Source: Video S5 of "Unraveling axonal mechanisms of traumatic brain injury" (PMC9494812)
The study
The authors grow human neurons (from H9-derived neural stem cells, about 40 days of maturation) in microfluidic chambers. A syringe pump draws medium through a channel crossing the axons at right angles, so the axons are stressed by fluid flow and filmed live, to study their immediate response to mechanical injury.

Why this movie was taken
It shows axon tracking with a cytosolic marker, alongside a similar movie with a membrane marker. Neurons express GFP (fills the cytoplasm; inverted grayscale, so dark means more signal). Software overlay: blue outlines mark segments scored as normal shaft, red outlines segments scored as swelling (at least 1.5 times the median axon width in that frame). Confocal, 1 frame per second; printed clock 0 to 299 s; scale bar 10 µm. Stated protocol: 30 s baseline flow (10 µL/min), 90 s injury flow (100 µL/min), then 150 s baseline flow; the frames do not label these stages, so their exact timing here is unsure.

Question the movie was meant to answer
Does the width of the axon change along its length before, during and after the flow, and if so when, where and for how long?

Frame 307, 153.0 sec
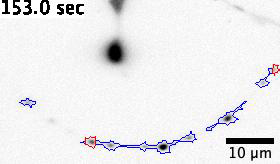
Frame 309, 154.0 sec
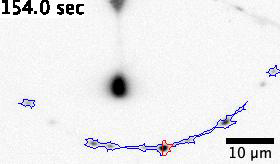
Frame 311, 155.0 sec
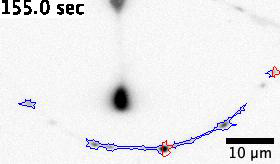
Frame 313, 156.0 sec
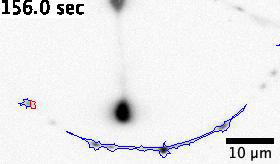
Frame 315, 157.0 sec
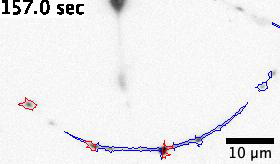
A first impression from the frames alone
A GFP-dense drop several times wider than the neurite leaves the process, travels tethered along the neurite, then is lost. Seen: a continuous club at 152.5 s becomes a stub, thread and rounded drop of about 4 by 5 µm by 153 s. The drop slows, takes a teardrop shape, moves along the neurite's line and disappears by 157 s. Inference: this could be bulk cytoplasm expulsion followed by scission, resembling flow-driven shedding of a large vesicle, or a separate body dragged along the outside. If it is neuronal cytoplasm, flow injury can remove a large volume while a thin neurite survives, and the swelling score does not record it.

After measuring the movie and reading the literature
Flow pulls a tethered drop off a neurite
In one human nerve-cell process under fluid stress, a dense fluorescent drop about 4 by 5 µm pinches off, slides a short way on a thin thread and is lost while the thread remains; one other movie of five opened, with a membrane label, shows a membrane-rimmed bulge lost from a fibre in a similar way.

What cannot be tested comes first. This movie has only cytosolic GFP, so membrane continuity, contents, resealing, and severing versus bursting stay open, and no matched no-flow movie was available to test drag as the cause.

What is seen is one event in one process lying outside the software's traced axon. As the axon is swept away (about 139-143 s), the process lengthens by about 7 µm into a club. In one half-second step (frames 306-307) it becomes a short stub, a thin thread and a dense drop no larger than about 3.8 by 4.9 µm. Summed GFP signal changes from 155k to 142k across the pinch and drops from 141k to 43k when the drop vanishes at frame 315. The drop thus most likely came from the process and held about 70% of the process signal inside the field. How much the whole cell lost is unknown: material had entered from beyond the field edge beforehand, and the drop is saturated. Display steps at frames 290 and 327 do not coincide with either transition. An unrelated fibre brightens after the loss, so stub refilling cannot be claimed.

The drop moved at 2-10 µm/s, far below the medium speeds measured in the paper (hundreds of mm/s at the injury rate), so it was probably held. A thread and a bulb remained and drew back slowly; a faint, already dimmed neurite line persisted further down.

One of five other movies repeats the outline. In Video S4 a body with a membrane rim on a side fibre stretches from 5.0 to 7.9 µm, is gone one frame later and leaves a thread that shortens, unevenly, over about 8 s. That body was already round on entering the field. Video S6 shows separate bodies beside an axon (also Fig. 3B), so an outside body stays at about 15% for S5. Three further movies show nothing, but with poorly suited markers.

The text read or searched does not mention the event; Fig. 2C shows this movie with the drop cropped away, and Figs 1, 3, 6, S1 and S2 do not report it. The nearest paper opened concerns force-promoted large-vesicle extrusion from worm neurons (PMC11386954). What is left as new is rapid tethered loss from human neurites under flow, on two events. I judge the event real, its physics ordinary, and shedding of membrane-bounded cytoplasm plausible but unproven.

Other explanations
(a) A separate body dragged along the outside: about 15%. For: large Fluo-4-bright bodies with weak mem-mCherry slide beside the axon in S6, and Fig. 3B shows one. Against: no separate outline in the club before the pinch, and the process loses matching signal; saturation could hide an outline.
(b) A bolus sliding down a continuous neurite and out of the field: about 8%. For: path parallels the neurite, which persists distally. Against: vanishes within 0.5 s after moving 2-3 µm/s, with a thread left short of its last position.
(c) Nucleus or soma inside the drop: not excluded as cargo, GFP also fills nuclei. Projections at the channel lack MAP2 (text), which argues against somata there but does not test this process.
(d) Display, focus or splice artefact: under 2%. Seen in 8 consecutive frames, no duplicated frames, no matching jump in other structures at 306-307.
(e) Bursting rather than severing at the end: about 30% of that end-point question. No diffuse rise in background, but flow would clear it. The paper finds no significant dextran uptake (Fig. S2B), which concerns axon shafts, not this drop.

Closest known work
PMC11386954 (opened by keyword passages): the nearest paper I opened. Mechanical force from uterine filling potentiates extrusion of large vesicles (exophers) from C. elegans touch neurons. Same: force-promoted loss of a micrometre-sized neuronal body. Differs: worm, proteostressed soma, adult-life time scale. It mentions that fluid-shear-exposed mouse kidney tubule cells also release exopher-like vesicles. Left as new: seconds-scale pinching and tethered loss from a human neurite under flow, seen in 2 events.
Abstracts only, not opened: PMC10023159 (worm exophers); PMC4928115 (flow-loaded neutrophil tethers that break); PMC7508847 and PMC11581001 (axonal spheroids and their disappearance); PMC7005088 (axolemma deformation in axonal injury). Seven title/abstract searches found no report of flow pinching a drop off a live neurite; that is a limited search.

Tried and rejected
Frame duplication or splicing: rejected. Display change as source of the drop: rejected; steps at 290 and 327, not 306-307. Residual bulb equals the faint node seen before injury: left open, about 10 px apart in x and y. Bulb or stub brightening as proof of cytoplasm refilling: dropped, an unrelated fibre also brightens early on. Whole-cell loss: not measurable. S6 bodies as repeats: rejected. My earlier suggestions that the neurite reseals and that vanished swellings in the score may have been torn off: withdrawn, untested. Release soon after the end of high flow: dropped from the claim, as S5 timing rests on an inferred clock offset and n=2.

